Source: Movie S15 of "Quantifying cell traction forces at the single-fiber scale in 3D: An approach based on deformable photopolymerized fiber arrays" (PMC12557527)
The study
The authors print arrays of suspended, deformable hydrogel fibers by two-photon polymerization, coat them with fluorescent fibronectin (CF640R), seed cells on them, and compute traction forces from how far each fiber bends.

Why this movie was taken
It tests the method on an immune cell. One murine Lifeact-GFP macrophage is on medium-exposure fibers (700 µs, 160 µm long, stiffness 4.1 nN/µm, 5 µm lateral spacing; labelled "1 layer"). These are processed maps, not raw images. The cell is blue. Left: deflection map, fibers coloured 0 to 1.8 µm. Right: force density map, 0 to 0.6 nN/µm. The caption lists a maximum projection, top view and side view for each map; two views per map are visible and are not individually labelled. Forces are computed only where cell and fibers overlap, and forces along the fiber axis are not measured. Bottom: contractility (sum of forces, nN) against time (min). Total 130 min, about 43 distinct frames. No scale bar.

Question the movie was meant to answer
Does a macrophage measurably bend these fibers, and where and how do the computed forces and the cell's shape vary over time?

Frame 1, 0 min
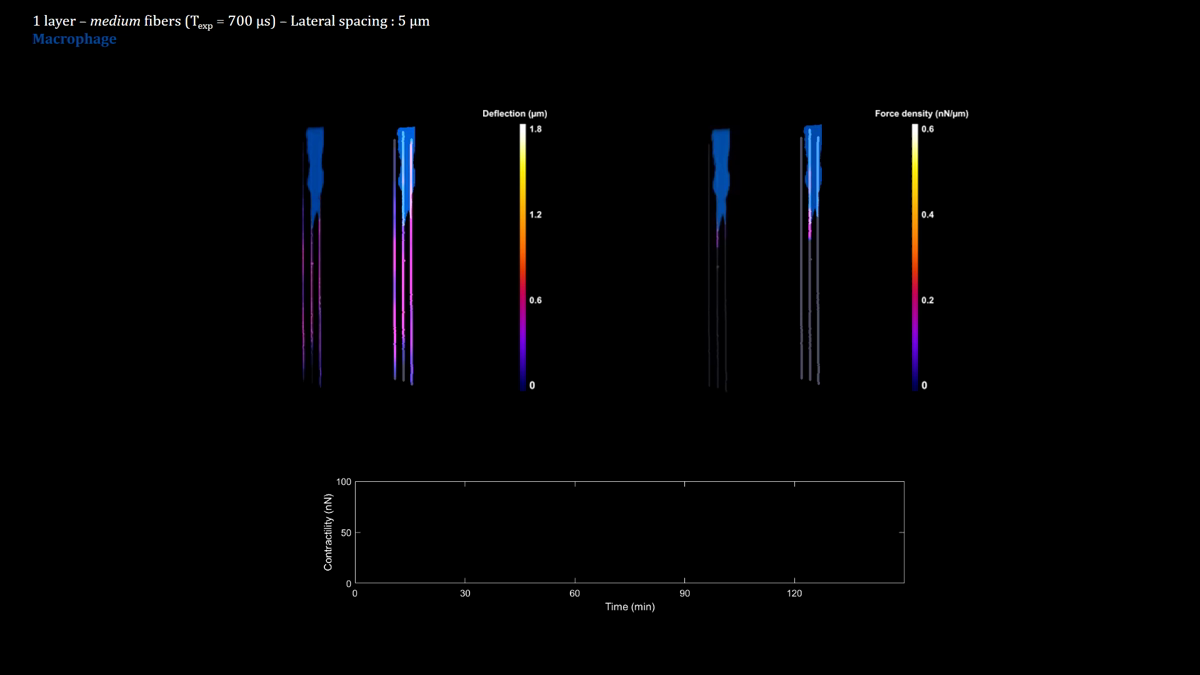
A macrophage grips its surroundings through integrins, which here can bind the fibronectin coat, and pulls on them with actin and myosin II. Macrophages are generally weaker pullers than fibroblasts, and their adhesions turn over quickly, so the question is whether one can bend a suspended fiber at all. Each fiber acts as a spring. A sideways pull bows it over a long stretch, so deflection spreads beyond the contact, whereas the computed force marks where the cell is acting. Pulling along the fibers, probably important for a cell aligned with them, goes unmeasured.

At the start the macrophage is already polarised along the array. Its elongated body, about 60 µm long judging from the fiber length, lies mainly over two of the three fibers near one end and narrows into a forked tip that follows them. Its squared-off far end is probably cut by the analysed field. Force is concentrated on the middle fiber around this tip, roughly 0.1–0.2 nN/µm, with little under most of the body, suggesting that the tip is an adhesive, pulling site. Whether it is a leading protrusion or a trailing tail cannot yet be told. Deflections of roughly 0.4–0.7 µm extend far past the cell, even on the outer fiber it barely touches, so some may be baseline offset or hidden contact. The contractility trace is still empty.

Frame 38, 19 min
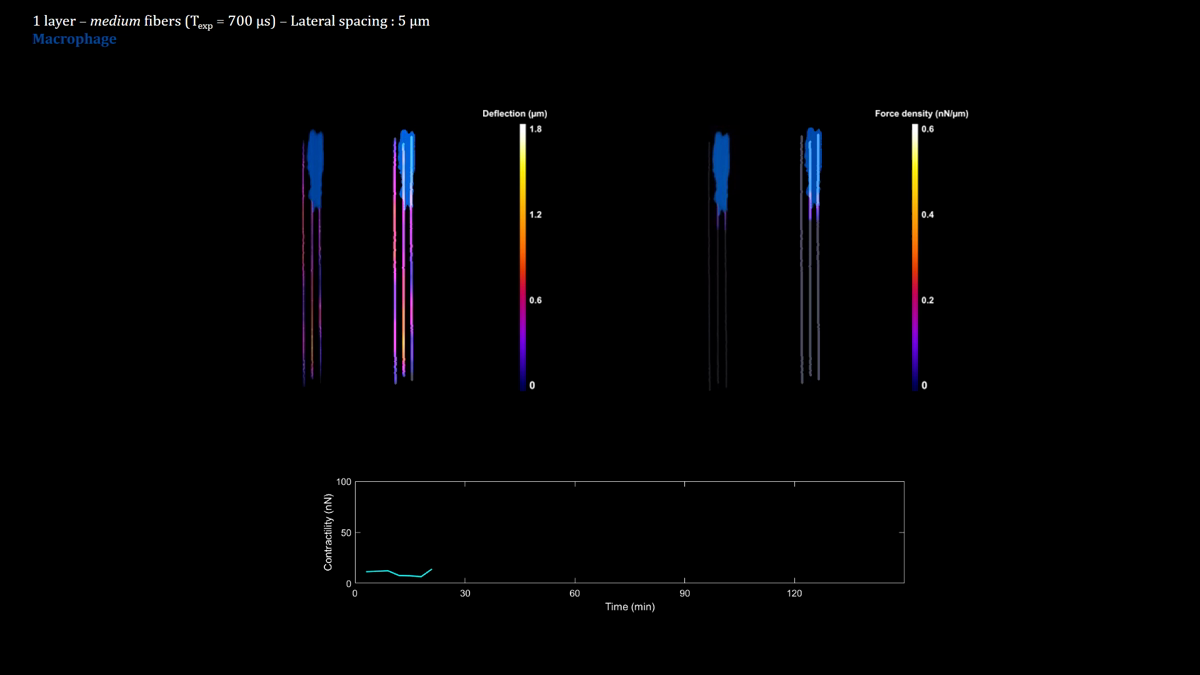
The macrophage draws in its tip and shortens, while its grip shifts back and forth between two fibers. The tip retreats about 12 µm in the first 13 min and then stops, its outer prong regaining about 4 µm by 19 min. This makes it look less like an advancing protrusion and more like a retracting process or tail. The opposite end is now rounded and notched and has drawn in 2–3 µm, so it seems to lie inside the field, with no visible advance to compensate.

Force at the tip passes from the middle fiber to its neighbour by 4 min, returns to the middle fiber at 10 min, nearly vanishes at 13, reappears on the neighbour at 16 and is weak on both at 19. Short-lived adhesions detaching and re-forming would explain this, although adhesions are not labelled. Contractility falls from about 12 to below 7 nN, then reads 14 nN at about 21 min on the plot. The trace seems to average about three successive maps, and the 19-min map itself shows little force, so this last rise cannot be assigned to the tip's grip.

The untouched fiber still shows deflections of 0.7–0.8 µm or more, and the middle fiber reaches about 1 µm some 80 µm beyond the tip. A pull near the tip should not peak that far away, so tracking error, drift or an unseen load probably contributes, and these small forces need caution.

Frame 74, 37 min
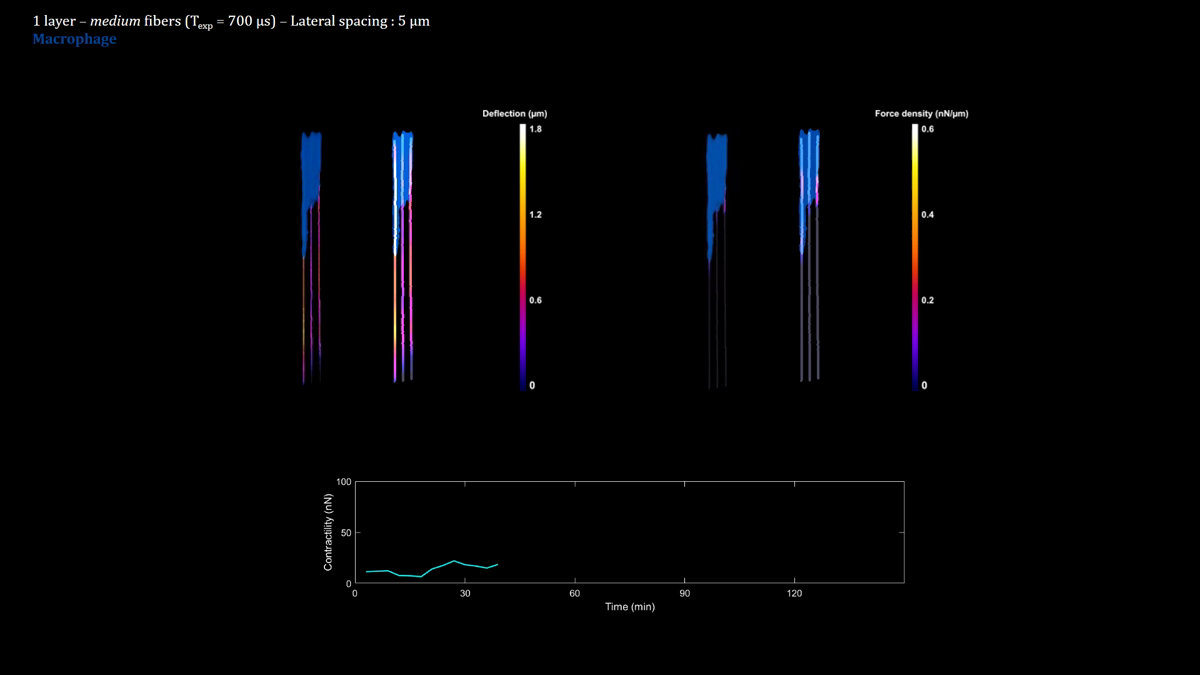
The macrophage captures the third fiber and uses it as a track for a new protrusion. By 22 min a side lobe bridges the gap to this outer fiber. The lobe broadens along it by 28 min, then a narrow process extends roughly 35 µm in 9 min, while the ends on the other two fibers draw back by roughly 5–10 µm. Rapid elongation along a guide suggests actin-driven protrusion, although actin is not shown separately. The earlier tail reading now looks too strong, since this end can also protrude. Elongated fibroblasts likewise reach sideways to engage a neighbouring fiber and then widen the contact (PMC7374753).

Force is highest at first contact, about 0.4–0.6 nN/µm over a short stretch, then weakens there as contact spreads; the advancing tip carries little sideways force. Its pull may be mostly along the fiber, hence unmeasured. Contractility peaks near 22 nN at 27 min, dips to 15 and recovers to 18.

Because this fiber was already deflected before visible contact, part of that initial peak may be existing bending assigned to a tiny contact. Its present deflection does not settle the matter: beyond the tip it rises, peaking some 45 µm away before falling toward the fiber's end. A pull at the tip alone should not do that, so drift, tracking error or an unseen load probably still contributes.

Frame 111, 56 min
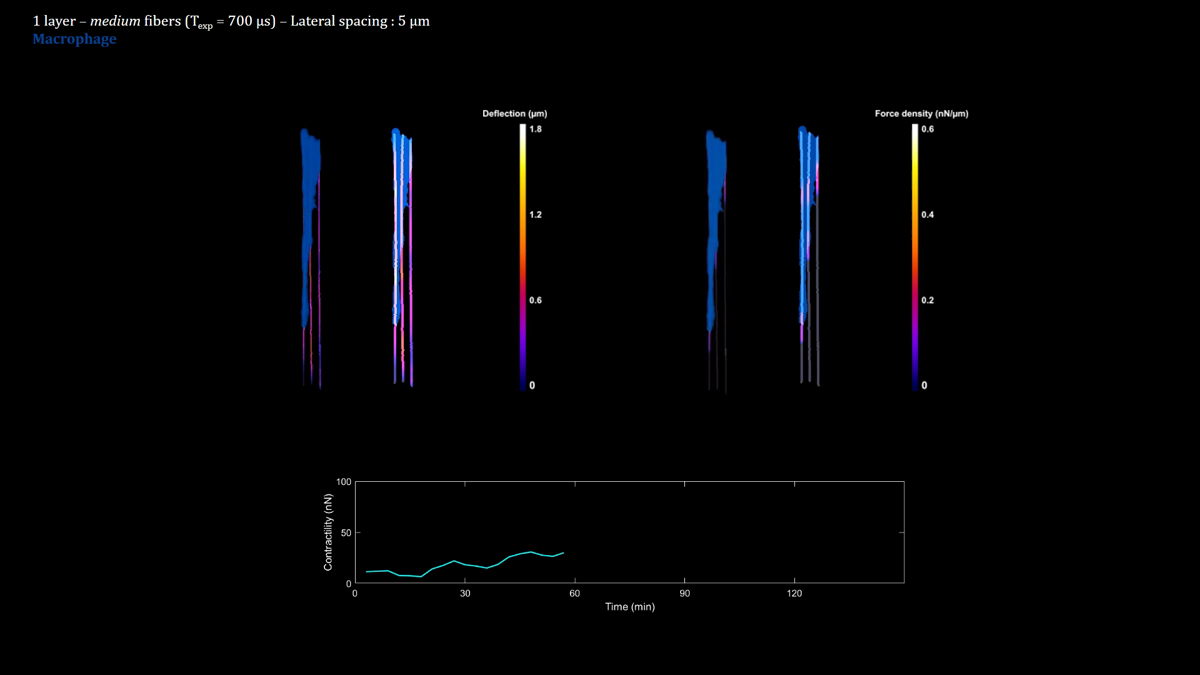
The macrophage stretches along its newly captured fiber without hauling its body forward, growing from about 80 to 125 µm. The protrusion gains roughly 20 µm by 43 min, slows, then stalls after 53 min, while the opposite end stays put. Continued actin assembly at the tip with persistent rear anchorage would explain this, although neither is shown.

The protrusion also reaches sideways: from 40 min it touches the middle fiber and pulls there. At 43 min the process and this side contact pull together over long stretches and carry most of the mapped force, as if the cell were loading two neighbouring fibers against each other, though the maps give no direction. By 50 min the side contact has partly withdrawn. On the other outer fiber, a short contact pulls hardest at 40 and 47 min (roughly 0.4–0.6 nN/µm), then weakens. The advancing tip now intermittently carries about 0.2 nN/µm, so it is not as force-free as I suggested. These shifts fit repeated gripping and release.

Contractility rises from 18 to 31 nN by 48 min, then holds near 27–30. Longer contact probably contributes, since only overlapped fiber is counted, so stronger myosin pulling need not be the cause.

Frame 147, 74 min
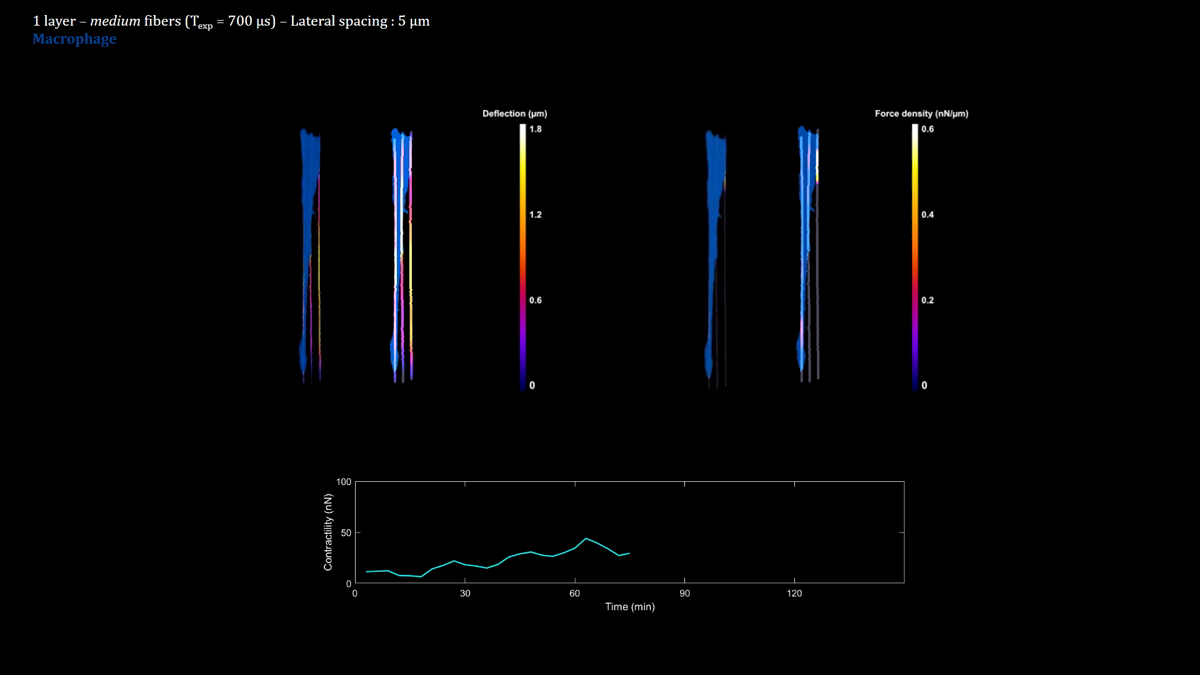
The macrophage pauses and pulls, then extends along its fiber almost to the end while its body stays anchored. Its protrusion makes no lasting gain until 62 min, advances roughly 27 µm in 9 min, then stops by 74 min. The cell is now about 155 µm long, with a thinned shaft and swollen tip, suggesting that cell contents entered the process without the rear letting go.

During the pause, the leading end pulls at roughly 0.4–0.6 nN/µm and contractility peaks near 44 nN at 63 min. As the tip starts to advance its measured sideways force nearly vanishes, but the total does not fall at once: at 66 min strong force has moved back to the middle and other outer fibers near the body. It drops in the next map, and contractility falls to about 27 nN by 72 min, with modest force back at the tip once it stops. Probably, contractile adhesions at the tip release and actin-driven extension takes over while the body keeps its hold, though the pull may simply turn along the fiber.

Elongation with falling force weakens my contact-length explanation. Strong force near the body jumps between fibers, reaching the other outer one again at 74 min; its deflection also swings sharply within 3 min, so brief gripping and tracking noise remain hard to separate.

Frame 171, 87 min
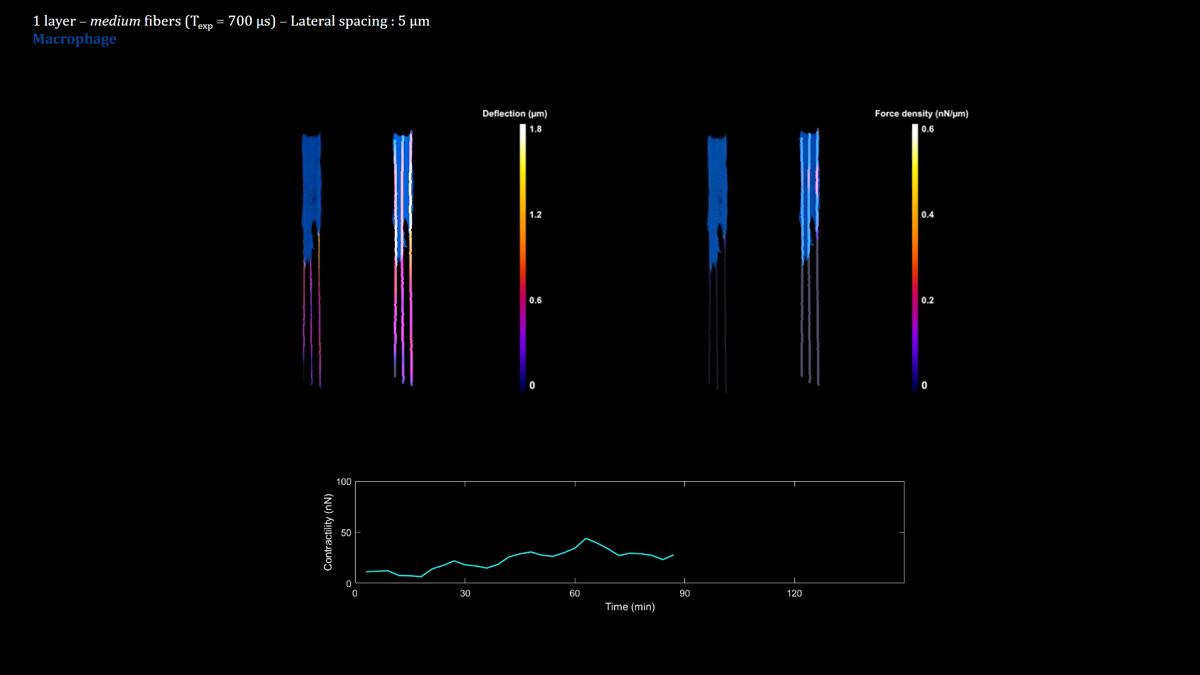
The macrophage abandons its long protrusion and gathers back around its anchored body, while spreading along the opposite outer fiber. The tip holds its place until about 79 min, pulling locally at 0.3 nN/µm or more (the cell overlay hides the exact value), then lets go: it withdraws about 70 µm by 87 min, shortening the cell to roughly 85 µm. Tip force drops as retreat begins, returns weakly at 83 min and is nearly gone by 87 min. Adhesions probably failed or were dismantled, letting actomyosin and membrane tension draw the process in; neither is labelled here.

A thin side spur on the shaft points toward the opposite outer fiber through 83 min, carrying no measured force. By 87 min contact on that fiber has lengthened from about 30 to over 60 µm, passing the spur's position, and the body widens across all three fibers. The spur resembles the thin lateral extensions with which fibroblasts find neighbouring fibers (PMC7374753), but here the contact grows mainly from the body. Cytoplasm and membrane are probably being reallocated between competing protrusions, making the long process exploratory rather than a committed migration front.

Contractility dips from about 29 to 24 nN at 84 min and reads 28 at 87. The trace appears to average neighbouring maps, and the 87-min map itself shows only weak force on all three fibers, so detachment probably cost more grip than the trace suggests.

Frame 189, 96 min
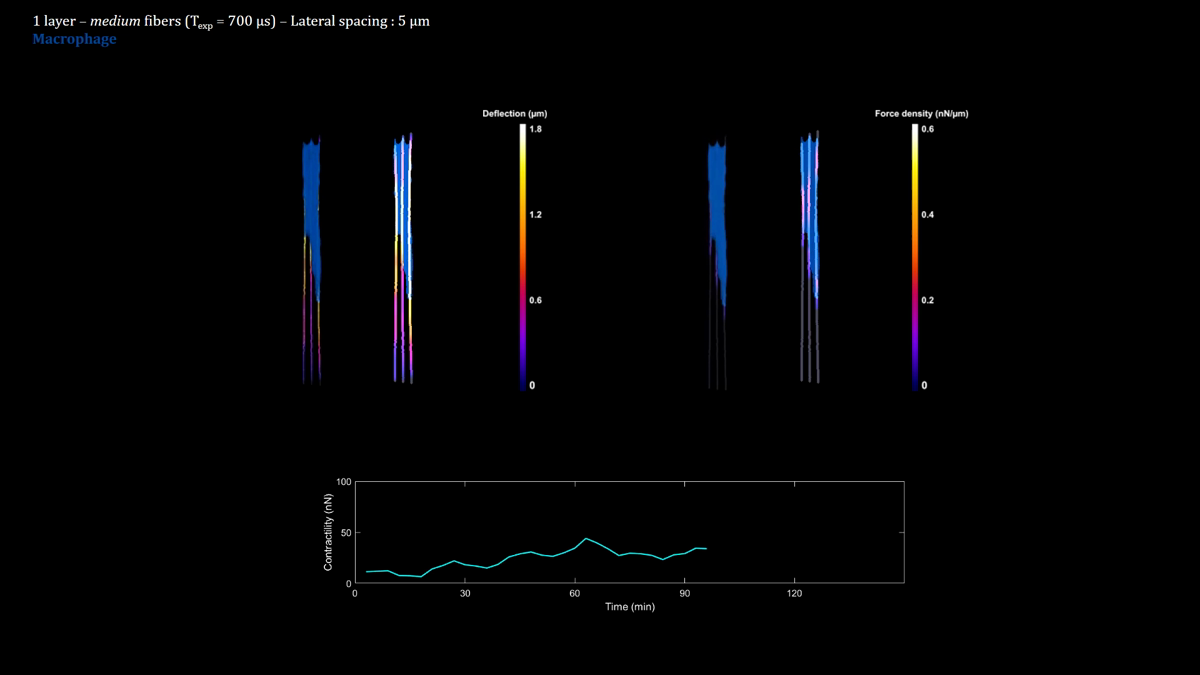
The macrophage switches tracks: it keeps withdrawing from the fiber that carried its long process and sends a new, tapering protrusion along the opposite outer fiber. The two ends draw level near 90 min. By 96 min the new tip has gained roughly 40–45 µm at a steady rate of about 5 µm/min, while the old one has lost some 15–20 µm and the cell is about 100 µm long. This reciprocal change supports competition between protrusions for actin, membrane and cytoplasm, although none is measured separately.

Unlike the earlier extensions, this tip pulls sideways as it advances, at roughly 0.2–0.3 nN/µm at 90 and 93 min, so advance does not require the loss of lateral grip I proposed at 74 min. The strongest force stays under the body but jumps from one outer fiber at 90 min to the other at 93 min, probably mixing adhesion turnover with tracking noise.

Contractility rises from 28 to about 34 nN. The newly gripped fiber bends more, with deflection fading beyond the tip, as expected from a cellular pull.

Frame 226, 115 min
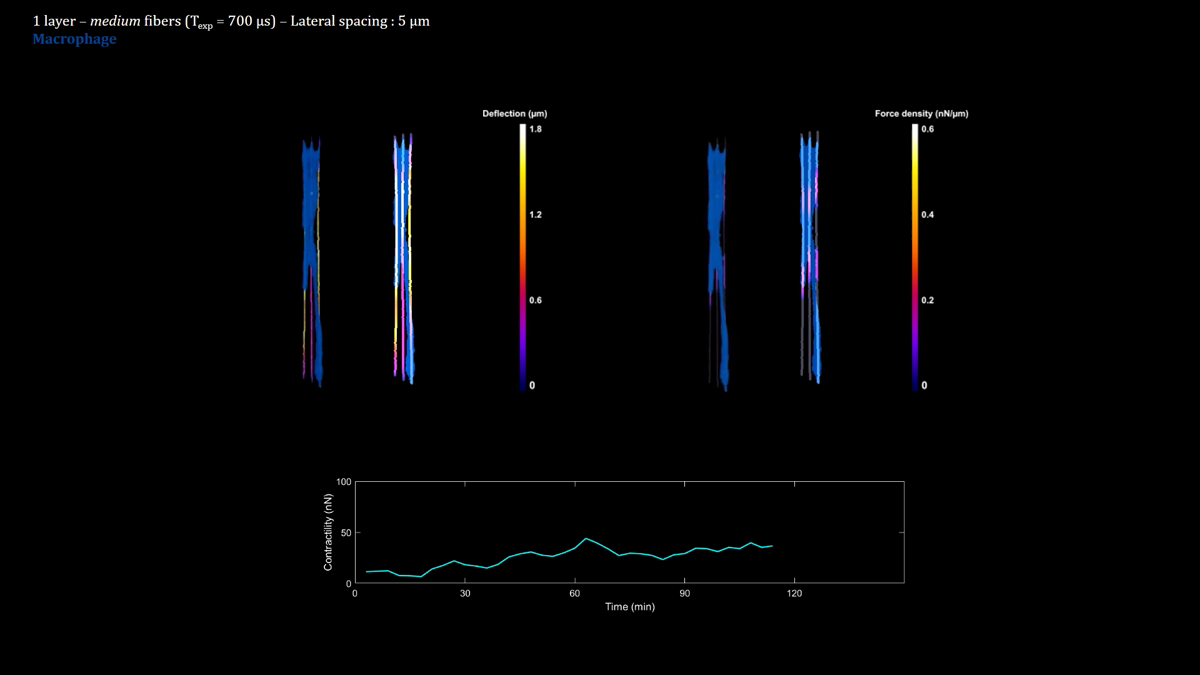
The macrophage runs its new protrusion out to the end of its fiber, then starts growing along the fiber it had abandoned, with its rear slipping only 2–3 µm. The protrusion gains roughly 45 µm by 109 min, then slows as it reaches the fiber's end, where track probably runs out. As before, its shaft thins behind a thicker tip, and the cell reaches about 155 µm. From 109 min the opposite edge readvances some 30 µm in 6 min without the first process having retracted, so "switches tracks" at 96 min was too strong, and competition between protrusions is not all-or-nothing.

By 115 min the body has peeled off a stretch of the new track, and that fiber's deflection eases while the other two stay bent, suggesting a shift of grip. Tip force is modest at 99 min, faint at 102, flares to at least 0.3 nN/µm near the tip at 112 (the cell overlay hides the exact value), then vanishes: brief gripping or tracking noise. Contractility only fluctuates between 31 and 40 nN, ending near 37, so about 50 µm of added length brings little extra measured force.

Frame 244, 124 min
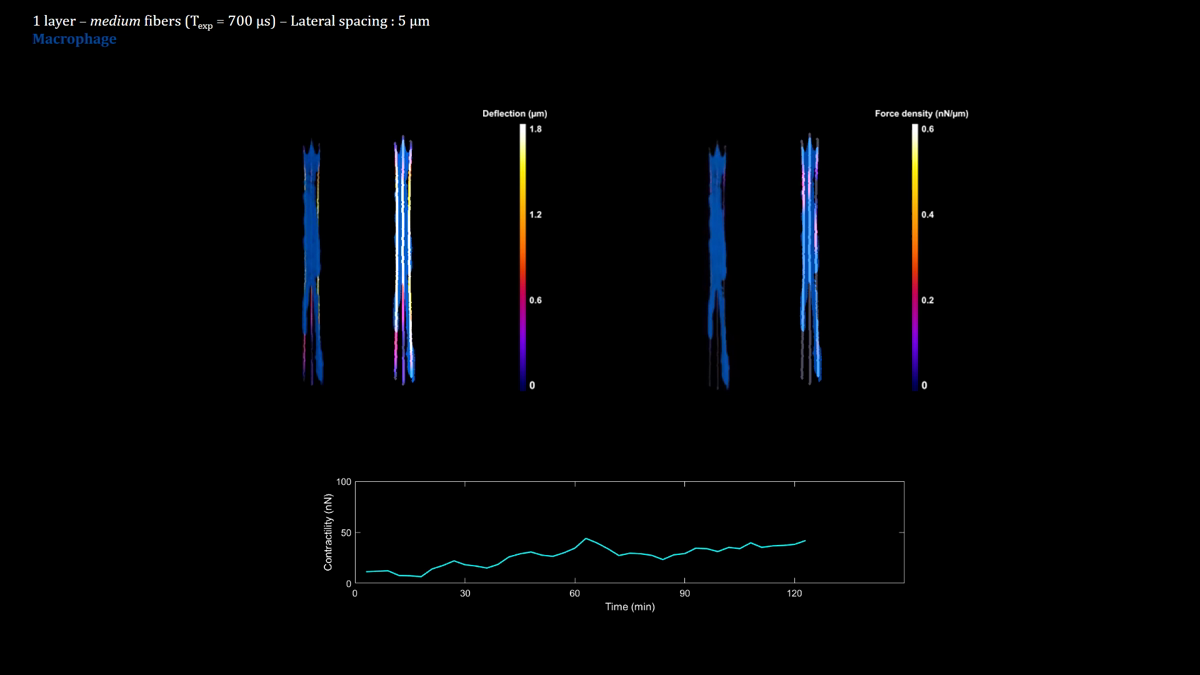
The macrophage shifts its bulk forward and re-grips the fiber it had peeled away from, while still growing along the other outer fiber, so it now keeps two protrusions side by side. The body narrows near the rear and its widest part moves toward mid-cell, although the rear edge itself slips only 2–3 µm. The readvancing tip gains about 28 µm, fast to 118 min, nearly pausing, then moving again, while the longer process holds at its fiber's end. This further weakens strict competition between protrusions.

From 118 min a lobe of the body pushes along the re-gripped fiber at about 6 µm/min, almost closing the gap to the long process, while contact opens nearer the rear. Together with the shifting bulk, this suggests body contents flowing forward along an already extended process, with new adhesions probably forming ahead as older ones release; neither flow nor adhesions are imaged.

A short contact near the rear reaches roughly 0.5–0.6 nN/µm at 118 min, then fades. This fiber's deflection swings too, so tracking noise remains possible. Contractility climbs from 37 to about 42 nN, near its 63 min peak, but added contact may contribute.

